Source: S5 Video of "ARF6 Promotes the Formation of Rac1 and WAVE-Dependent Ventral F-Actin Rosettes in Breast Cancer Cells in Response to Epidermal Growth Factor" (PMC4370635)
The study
The authors raise or lower ARF6 activity in human MDA-MB-231 breast adenocarcinoma cells, and examine the actin cytoskeleton at the ventral (substrate-facing) cell surface and at the cell edge, using fixed-cell staining and live imaging.

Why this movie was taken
It compares control and ARF6-silenced cells. Left panel (siNT): cells treated with a non-targeting siRNA and expressing GFP-cortactin. Right panel (siARF6): cells treated with ARF6 siRNA and expressing DsRed-cortactin. Cortactin is an F-actin-binding protein; both channels are shown in grey. The two populations were mixed, plated on unlabelled cross-linked gelatin for two hours, then imaged by simultaneous dual-colour TIRF microscopy, which shows fluorescence close to the substrate. One image was taken per minute; the printed clock runs from 0 to 582 min. Scale bar 10 µm. The bright line across the left cell in the first frame is not explained in the caption.

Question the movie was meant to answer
How do cortactin distribution at the ventral surface and the cell edge behave over time, and do they differ between control and ARF6-silenced cells?

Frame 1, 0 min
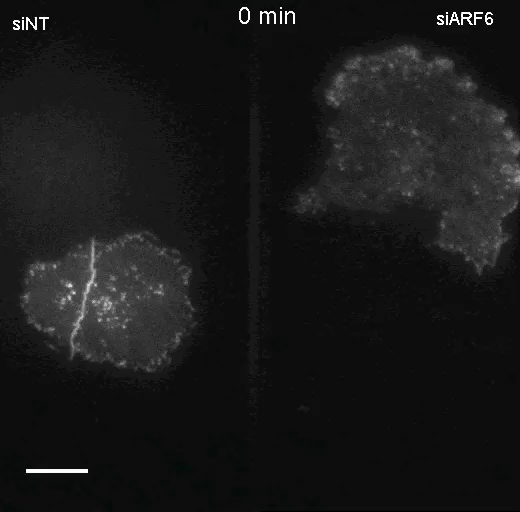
Two MDA-MB-231 cells are gripping gelatin after two hours of adhesion, and cortactin reports where their actin is being remodelled close to the substrate. Cortactin binds F-actin and stabilises Arp2/3-branched networks. In these cells such networks are known to drive protrusion at the edge, form the cores of matrix-degrading invadopodia beneath the cell, and assemble on endosomes. ARF6 cycles between GDP and GTP at the plasma membrane and endosomes, where it regulates membrane recycling, phosphoinositide lipids and Rac-dependent actin, so silencing it could affect both the ventral and the edge pools.

The control cell is compact and rounded, with no obvious front. Cortactin forms short patches around its rim and bright clustered puncta under its centre, probably invadopodia or their precursors, although actin-coated endosomes near the membrane would look similar. The line crossing this cell from edge to edge may be cortactin gathered along a crease in the gelatin or at a contact between two cells; one frame cannot decide.

The ARF6-silenced cell is more irregular, with broad cortactin-rich patches along its convex margin, narrower extensions elsewhere, and fainter, more scattered ventral puncta. Different fluorophores make absolute brightness uncomparable, and one cell per condition at one time point cannot yet establish an ARF6 effect.

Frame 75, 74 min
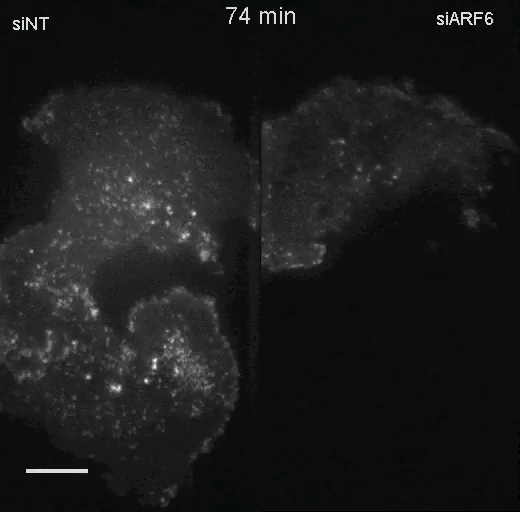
The control material now behaves as two cells, perhaps daughters respreading after division or two cells that settled side by side; no division was seen. They flatten mostly within the first 12 minutes. The straight line between them buckles from about 4 min into a wavy cortactin band, as if the two edges push against or over one another, and from about 28 min a gap opens along it and widens. This corrects my first note: the line was most likely cortactin-rich actin at a cell-cell contact, not a gelatin crease, and the "compact cell" was a pair. A short bright line briefly re-forms where two lobes touch at about 62 minutes, which supports this.

As the control cells spread, their ventral cortactin becomes numerous bright, separated puncta, then also dense fields of finer ones, one of them inside a lobe just as it swells at 38–42 min, while a cortactin rim marks the advancing lobes. Branched actin is probably assembling at both sites; the bright puncta could be invadopodia or actin-coated endosomes.

The ARF6-silenced cell still protrudes, extending a cortactin-edged lobe toward the control panel while its opposite end narrows and retracts. Its ventral puncta stay sparser and fainter, suggesting that ventral assemblies need ARF6 more than edge protrusion does. The control cells' recent respreading could also contribute to this difference.

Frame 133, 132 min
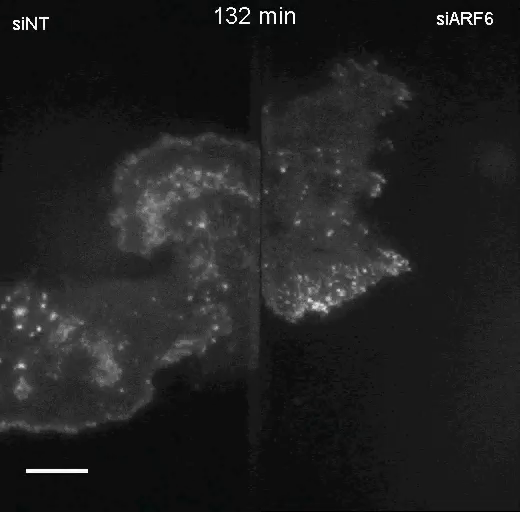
Both populations are now polarising and migrating, but they deploy cortactin differently. The ARF6-silenced cell pulls in the arm pointing away from the control panel, mostly by about 103 min, while its opposite lobe advances roughly 8 µm, only about 0.15 µm per minute. Cortactin builds up steadily along that front, from a thin edge into a deep, bright band of crowded puncta, whereas puncta under the rest of the cell stay few and isolated. Branched-actin assembly has probably become concentrated behind the protruding membrane. Protrusion in this cell tolerates ARF6 loss, but its front is slower than a control lobe, which gains about 0.4 µm per minute from 119 min.

In the control cells, the broad sheet beyond the gap loses its puncta and withdraws between about 84 and 113 min, probably by actomyosin contraction. One neighbour advances a lobe into the vacated space and later retracts its tail. Their cortactin marks thinner rims, while bright ventral puncta persist. Fine fields come and go behind the edge; one appears at 80 min, widens into an arc behind an advancing rim by 83 min and is breaking up by 87 min, as a travelling patch of branched actin might. This persistence of bright puncta makes recent respreading a weaker explanation for the ventral difference.

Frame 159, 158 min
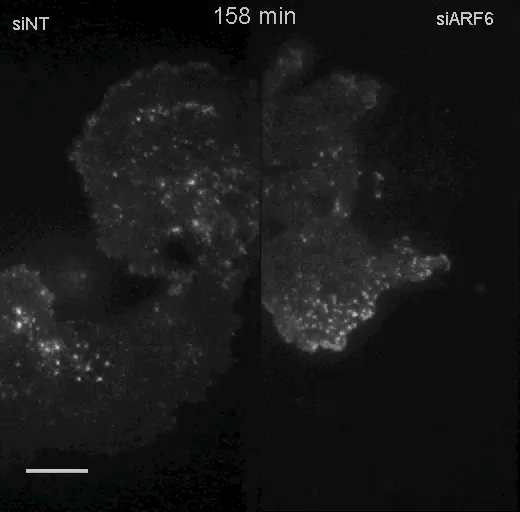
The control pair is exchanging territory. The upper cell advances its outer edge about 10 µm in 26 minutes and fills in the notch in its flank, while it withdraws the tail lying against its neighbour. The lower cell spreads into that space, mostly between 136 and 149 min. As focus sharpens, the dense fields I described resolve into many separate puncta. These persist beneath the upper cell's body, with another row several micrometres behind its thin rim, so its branched-actin assemblies remain distributed across the ventral surface.

The ARF6-silenced cell pushes its main lobe forward about 5 µm, drives out a pointed side extension, and pulls in its opposite flank, leaving small cortactin patches outside the main footprint. Its frontal band loosens into discrete puncta reaching up to 10 µm behind the edge, while the central underside stays sparse. This qualifies my earlier view: ARF6 loss does not abolish ventral puncta here. It more likely changes where they form, perhaps through altered membrane or Rac regulation.

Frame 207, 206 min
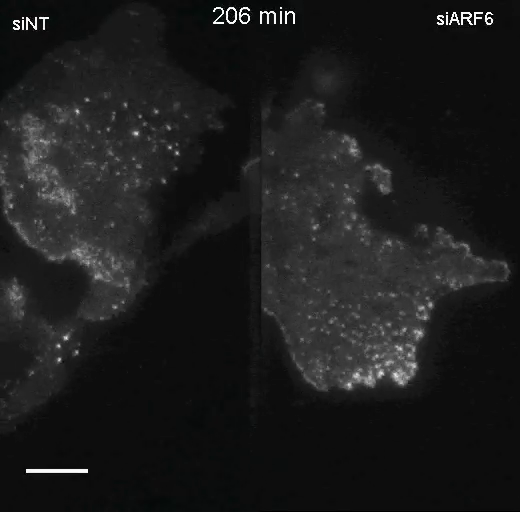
The control upper cell is now migrating persistently away from its former territory. Its front moves about 12 µm in roughly 40 minutes while its rear withdraws; from about 182 min it also pushes a cortactin-rimmed lobe toward its neighbour. The lower cell's claim to the shared space was brief: its sheet withdraws mostly between 166 and 182 min, probably by contraction. Bright, separated puncta stay beneath the upper cell's body, whereas fields of finer puncta dissolve and reform elsewhere within about 8 minutes, suggesting two ventral actin populations with different lifetimes.

The ARF6-silenced cell keeps its polarity, advancing its main lobe about 6 µm and its side extension about 10 µm as its far end retracts, leaving a hooked, cortactin-rich projection at its margin. Puncta remain brightest and most crowded toward the front, but faint ones now dot the body too. The ventral difference I stressed is therefore one of degree and placement, and could partly reflect each cell's migratory state.

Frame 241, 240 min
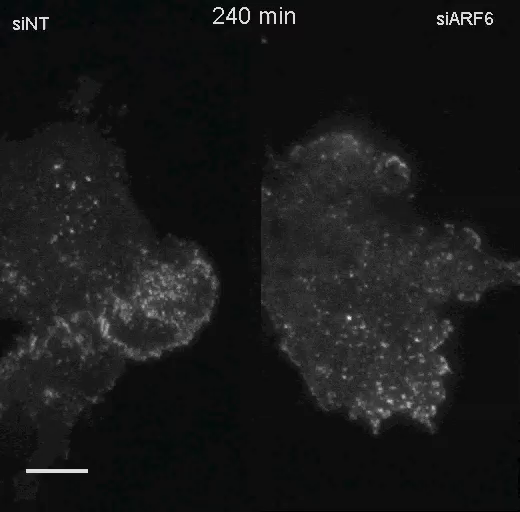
The control upper cell is repolarising, so the persistent migration I described has ended. Its upper region withdraws almost 20 µm, leaving small cortactin-positive remnants. Meanwhile a new lobe pushes out on the opposite side, advancing about 8 µm mostly between 212 and 229 min, then rounding up behind a cortactin rim. A dense field of fine puncta appears inside this lobe by 229 min, suggesting that short-lived assemblies follow new protrusion, while fewer bright, separated puncta remain beneath the body. The lower cell re-advances, and a cortactin line marks their meeting by 223 min, buckles, then breaks into short streaks. This supports reading the first frame's line as a contact, probably between opposed protrusions.

The ARF6-silenced cell holds its direction, moving its main front steadily about 7 µm. Its side margin fills in around the hook, edged by transient cortactin arcs. Puncta spread farther back from the front, further blurring the ventral contrast with control.

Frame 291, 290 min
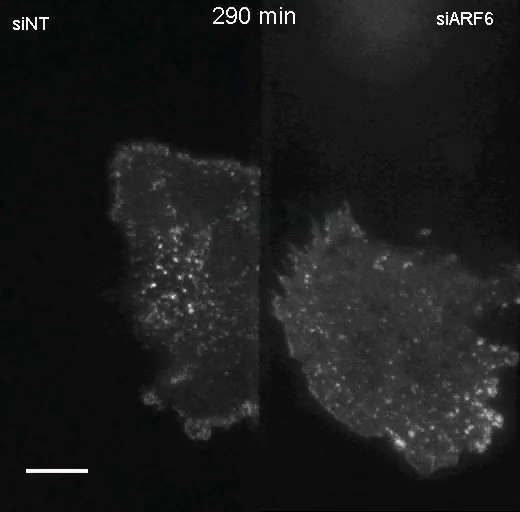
The control upper cell turns its new lobe into its main body. The lobe spreads until it runs beyond the panel edge, while the old body and tail withdraw more than 20 µm, clearing mostly between 265 and 282 min. The contact line dissolves by 257 min, and I can no longer follow the neighbour separately. Inside the lobe, fine puncta give way to fewer, brighter ones by 273 min. After a dimmer, finer field at 282 min, bright puncta cluster beneath the cell centre, well behind the thin cortactin rim. My two ventral populations may therefore be stages of one maturing assembly, although focus and relocation could mimic this.

The ARF6-silenced cell keeps its front, advancing 7–8 µm as its rear retracts about 11 µm into spiky margins, probably retraction fibres. A cortactin-dense projection forms by 257 min and broadens; bright puncta then crowd the leading margin while fainter ones dot the body. Placement separates these cells again: central in control, frontal after ARF6 loss.

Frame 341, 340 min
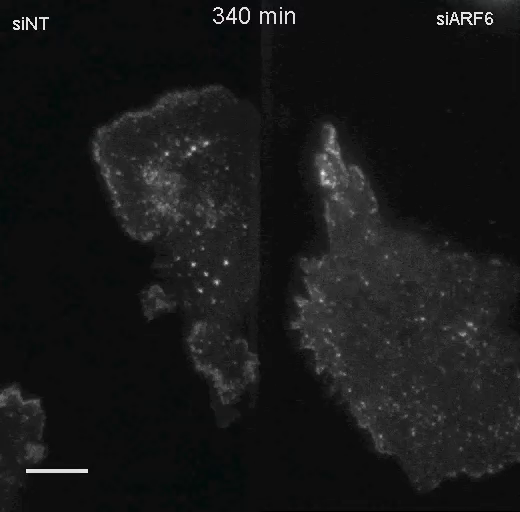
The control cell pushes a new front over fresh gelatin, about 10 µm ahead, after a burst of ventral actin assembly. Between 317 and 322 min a dense field of fine cortactin fills the space around its central bright puncta and a second patch appears nearer the front. Within about three minutes the central field has shifted outward and become a rim on a bulging flank, while the other lies along the margin that forms the new front's rim by 330 min. The field therefore spreads like a ventral actin wave that feeds protrusion, whereas the bright puncta it surrounds stay in place, as expected of substrate-anchored invadopodia. They dwindle from about twenty to about ten by 332 min. The long tail withdraws mostly between 315 and 332 min, followed by renewed cortactin-edged lobes at the rear. Another fine cloud lies behind the front at 332 min; by 340 min a row of bright puncta lies close to that site and another fine field beside it. This is consistent with assemblies maturing, though I cannot trace individual puncta.

The ARF6-silenced cell spreads beyond the panel edge and loses its crowded frontal puncta, leaving faint ones scattered beneath it, so the frontal placement I stressed was temporary. One tip of the spiky margin becomes a cortactin-rich arm, growing about 12 µm, mostly after 323 min at about 0.5 µm per minute; that part was not merely retraction fibres. Narrow protrusion is fast without dense ventral clusters.

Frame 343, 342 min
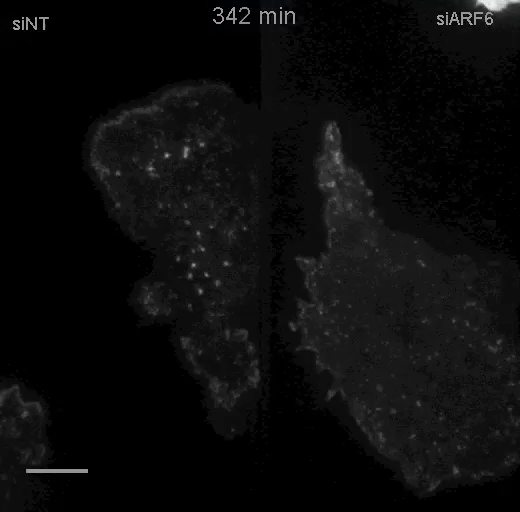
The control cell is turning over its two ventral actin populations at different speeds. The fine cortactin field behind its front breaks up within about a minute, while the bright puncta beneath the cell's middle keep nearly the same arrangement. Their number no longer falls and perhaps rises slightly, so the dwindling I described has paused. Invadopodia anchored to the gelatin would hold position like this; the fine field more likely reflects transient branched actin or mobile endosomal coats. A few bright puncta remain beside the vanished field, but I see no clear conversion from one to the other. The front keeps its rim and advances only about 1 µm.

The ARF6-silenced cell redistributes cortactin along its arm, which barely lengthens, and reshapes its spiky margin, including one new small spike. Its ventral puncta remain scattered.

The overall dimming is not cortactin loss: the labels and scale bar dim too, as a very bright object, perhaps another cell, enters the ARF6 panel.

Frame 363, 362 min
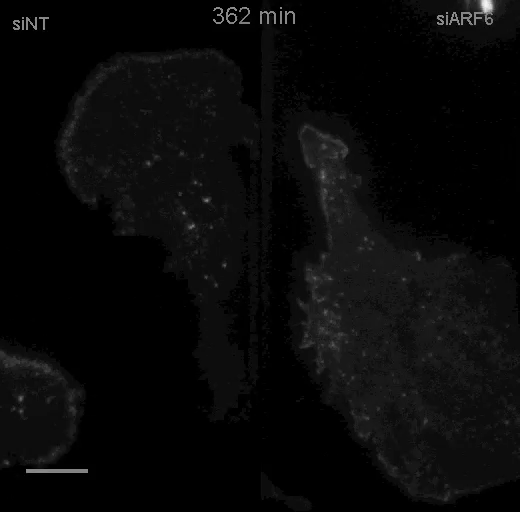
The control cell keeps some ventral actin assemblies fixed to the gelatin while it migrates past them. Its front advances about 5 µm behind a continuous cortactin rim, the side bulge is absorbed by 349 min, and the rear thins into a tail that loses its cortactin-rich margin by 359 min. At least two bright puncta near the tail's neck hold position for all 20 minutes, as expected of anchored invadopodia and less so of mobile endosomes. The row behind the front brightens until about 350 min, stays bright until about 355 min, then largely fades by 362 min, so the more rearward puncta outlast it. This weakens my idea that puncta disassemble simply because the cell leaves them behind. Another control cell advances a lobe about 6 µm, with several puncta beneath.

The ARF6-silenced cell turns its narrow arm tip into a cortactin-rimmed fan about 8 µm wide, mostly after 355 min, probably through branched-actin protrusion. Cortactin stays enriched at its spiky margin, while its ventral puncta remain faint and scattered; dimmer display may exaggerate this.

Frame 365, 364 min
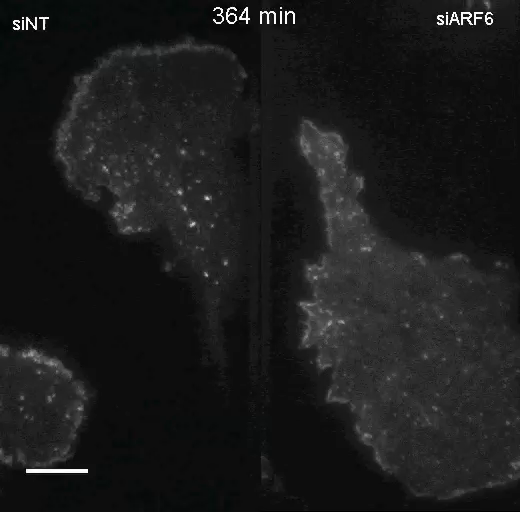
The control cell keeps its larger ventral actin assemblies anchored while finer ones reappear around them. At least five bright cortactin puncta, from mid-body to tail neck, hold their arrangement for two minutes as the front gains about 1 µm, favouring gelatin-attached invadopodia over mobile endosomes. More puncta gather behind the side of the front, starting at 363 min while the display is still dim, so some are probably newly assembled. Normal brightness at 364 min, as the very bright object leaves, reveals many others. The bright row behind the front does not return with the brightness, so its assemblies had truly disassembled while the rearward puncta persisted.

The ARF6-silenced cell still carries mostly faint, scattered puncta across its underside at normal display, so their weakness was not just dimming. Its cortactin stays enriched in the arm, the spiky margin and small edge patches, and an angular projection now stands out below the spikes. The arm's fan barely advances, but edge actin remains active without ARF6, alongside sparse ventral assemblies.

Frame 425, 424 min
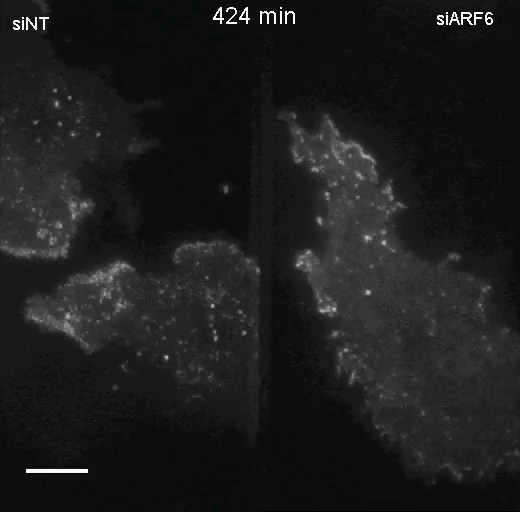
The control cells are crossing the gelatin by repeatedly rebuilding both edge and ventral actin. The lower cell advances about 26 µm by 404 min behind a cortactin rim, roughly 0.65 µm per minute, then loses the upper part of that rim as a lobe from the upper cell comes up against it. By 424 min the lobe has withdrawn and the lower cell's margin is notched between new cortactin-rich protrusions, possibly contact-induced retraction. The upper cell moves beyond the panel edge, leaving a tail fragment that briefly lights up with cortactin at 376–382 min before fading. Beneath it, a compact cortactin cluster at 374 min spreads by 384 min, opens into an arc by 386–388 min and has largely dispersed by 392 min. In other mammalian cells Arp2/3-dependent actin waves travel along the ventral membrane as spots and wavefronts (PMC3206032), and this cluster behaves like one. Fewer, brighter puncta occupy the area by 404–410 min, so maturation or disassembly and separate formation both remain possible.

The ARF6-silenced cell roughly doubles its arm's width to about 12 µm without much lengthening, while its body margins withdraw and turn ragged. Coarse cortactin patches crowd the arm, but puncta under the body stay mostly faint and sparse. Edge actin is thus vigorous despite ARF6 silencing, though less orderly than the control's continuous rims.

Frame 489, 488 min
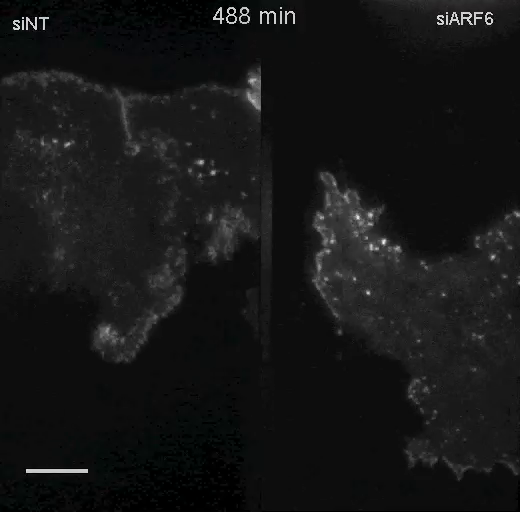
The two control cells meet, and instead of recoiling they advance side by side. Their rims first touch by 445 min, and cortactin marks a long contact by 456 min. From 467 min the contact loosens from the rear into diffuse patches, leaving only a short line near the joined fronts. MDA-MB-231 cells are known to lack E-cadherin, so this is probably a weak contact between opposed protrusions. The fronts gain about 12 µm in the last 32 minutes, so contact need not trigger retraction, as I suggested. Bright puncta reappear farther forward beneath the moving bodies, probably through new assembly.

The ARF6-silenced cell loses its arm: the tip thins into a thread by 445 min and is gone by 467 min, leaving a stub about 10 µm shorter, while the lower flank withdraws, probably by contraction. By 488 min the stub has a smooth cortactin rim along one flank and bright puncta crowding the other. I overstated its disorderly edge: both edge actin and local ventral clusters can form in this cell.

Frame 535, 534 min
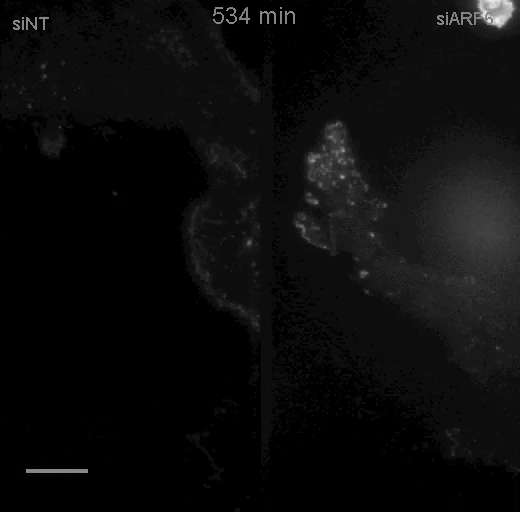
The control pair breaks its contact and the cells part. The contact line shortens by 496 min and a notch opens between the fronts. Cortactin then floods the notch as a broad patch at 499–501 min before the left-hand cell rebuilds a clean rim there. By 511 min a gap separates the cells as the right-hand one pulls back, so the side-by-side advance I described was brief, as expected of a weak adhesion. The left-hand cell snaps in its tail, about 16 µm of it within two or three minutes around 499 min, probably by actomyosin contraction; a cortactin-rich knob forms at the new rear at 504–508 min and puncta crowd under the cell's centre by 519 min. From about 511 min a cortactin-rimmed lobe spreads into the vacated space.

The ARF6-silenced cell repolarises toward its stub. The body flanks draw in, leaving a narrow neck, while the stub becomes a head packed with cortactin puncta by 519 min. Its tip then advances about 5–6 µm by 526 min, and a rimmed side lobe stands out by 534 min. As at 132 min, dense assemblies form at the front without ARF6, so placement again differs from the control's central cluster. A diffuse glow grows over the body from about 524 min as the body's puncta fade. It is not cortactin gain at the gelatin; it could be an out-of-focus cell above or this cell's own body lifting away.

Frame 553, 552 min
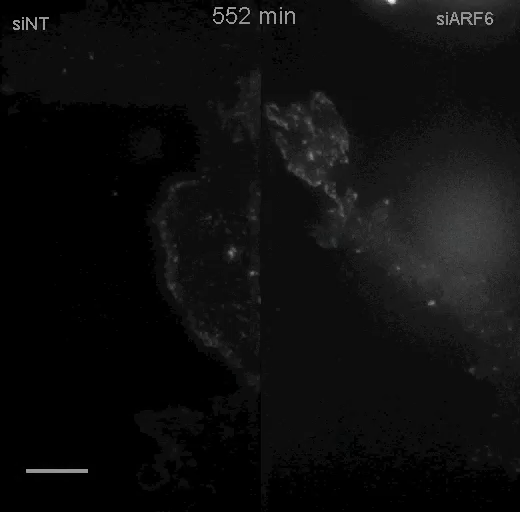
Both populations are turning recent lobes into new fronts. The control cell's lobe advances about 6 µm, behind a cortactin rim that breaks into a beaded band by 552 min, and another control margin pushes out about 9 µm below it. Fine puncta appear behind the rim at 537 and 543 min, then disperse within minutes. The brightest punctum shifts about 3 µm toward the front, so either it moves, as an endosome could, or neighbouring assemblies replace it; I should not treat every bright punctum as gelatin-anchored.

The ARF6-silenced cell commits to its head, which advances about 6–7 µm and broadens while the neck stays thin. The rimmed side lobe narrows to a point by 540 min and loses its clear outline by 552 min, as if it lost a competition between protrusions. The head's crowded puncta thin out as cortactin outlines its margin, so branched actin probably shifts toward the edge. Edge protrusion again persists despite ARF6 silencing, with frontal clusters proving transient.

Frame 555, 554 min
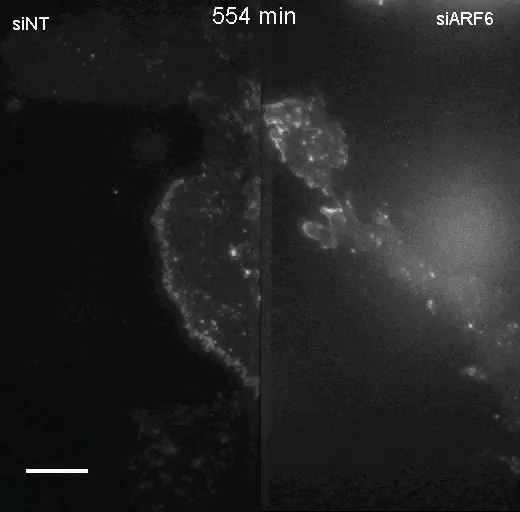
The ARF6-silenced cell reactivates edge actin at its neck. The side lobe breaks into cortactin patches at 553 min, then by 554 min forms a rounded, cortactin-rimmed loop reaching about 1.5 µm farther out, with a short bright bar beside it. Rapid rounding like this could be a small ruffle or a membrane bulge acquiring branched actin. The lobe had really lost its rim at 552 min, because the head kept its cortactin outline in the same dim frame, but that loss was not final, so branched actin can restart within about two minutes without ARF6. Meanwhile the head withdraws a small bump at its far end, and cortactin concentrates in the part nearest the control panel, where puncta and edge streaks remain crowded. A few bright puncta also dot the body.

The control cell's front barely advances, keeping its beaded rim. Its two brightest puncta stay nearly in place, while fine ones are visible again behind the rim, so their dispersal was probably exaggerated by dimming.

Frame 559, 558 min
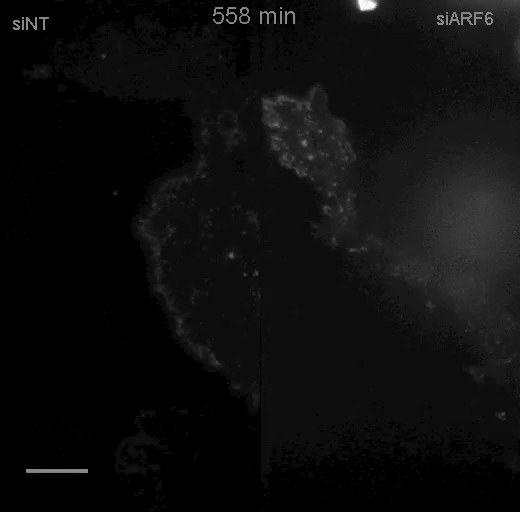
The ARF6-silenced cell dismantles the looped side lobe at its neck. The cortactin rim breaks into patches by 555 min, shrinks to short streaks by 556–557 min, and is almost gone by 558 min. The lobe's revival was therefore a brief burst of edge actin, probably a ruffle or bulge that failed to adhere. Meanwhile the bar beside it resolves into puncta as the neck next to the head broadens and fills with them. The head's outer flank gains about 1.5 µm, and a cortactin-rimmed knob grows 2–3 µm from its far end. Two bright puncta in the head roughly hold position, so stable ventral assemblies can also form despite ARF6 silencing.

The control cell advances its front about 2–3 µm and extends its rim around the upper shoulder. Its bright central puncta stay nearly in place, which again fits gelatin-anchored assemblies. The display dims again, so the fainter rims are not evidence of cortactin loss.

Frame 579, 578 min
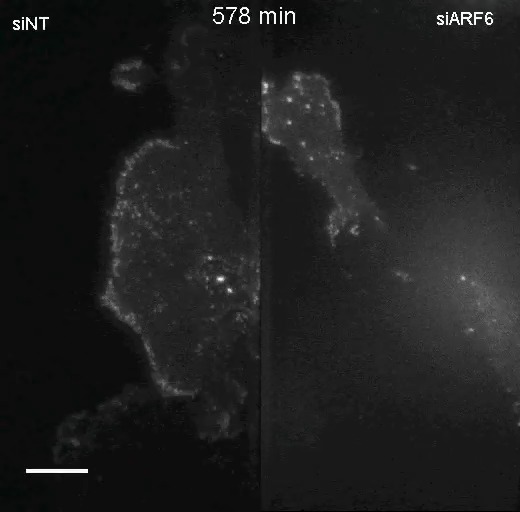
The control cell keeps migrating outward over a stationary ventral assembly. Its front gains about 4 µm at mid-height and up to 9 µm lower down behind a cortactin rim, and fine puncta populate the zone behind it by 571 min. Several bright puncta gather under its centre by 565 min. From 568 min the brightest barely moves while the edge advances, which again favours a gelatin-anchored invadopodium. The sheet above it withdraws over 10 µm, mostly at 561–568 min, leaving a cortactin-positive island.

The ARF6-silenced cell advances its head toward the control panel and absorbs the far knob by about 568 min. Crowded patches give way to separate, round puncta, with a clear rim on the outer flank by 578 min, so ARF6 loss abolishes neither pool. The body's flank withdraws; cortactin patches there hardly move and mostly fade by 575–578 min, probably adherent remnants. The body now barely connects visibly to the neck, whose end stays cortactin-rich. The diffuse glow shifts about 12 µm the same way as the retreating body, mostly between 570 and 574 min, which favours this cell's own body lifting off the gelatin over a separate cell above it.

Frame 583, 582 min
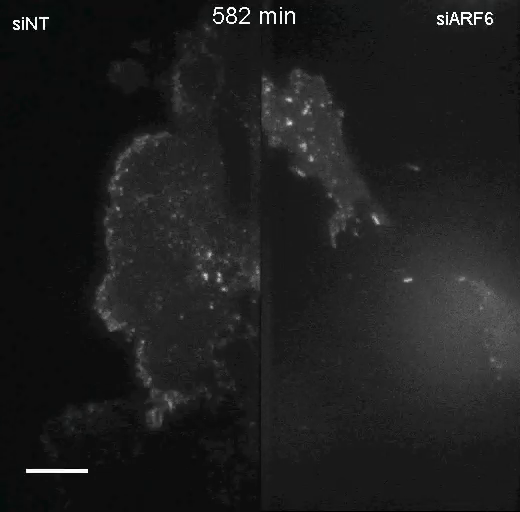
The control cell adds a small protrusion at its lower corner while keeping its ventral actin cluster anchored. A cortactin-rich spike appears there at 580 min and becomes a folded knob reaching about 5 µm beyond the old edge by 582 min, probably a ruffle; the rest of the front gains only about 1 µm. Three central puncta hold position while at least two join them by 580 min, so the cluster persists as it recruits new members. The island above loses its cortactin arcs.

The ARF6-silenced cell's head loses most of its smooth flank rim within two minutes, while four or five bright puncta keep their places and several intensify. They behave as stably as the control's, so such assemblies can form despite silencing. Cortactin sharpens into short bars at the neck's end from 579 min and at one remnant by 581 min; that remnant is not simply fading, as I suggested.

Overall, these cells suggest that ARF6 loss slows broad edge advance, to roughly half the control's typical rate, and alters ventral density, placement and rim continuity rather than abolishing either pool, but incomplete knockdown and so few cells limit that conclusion.

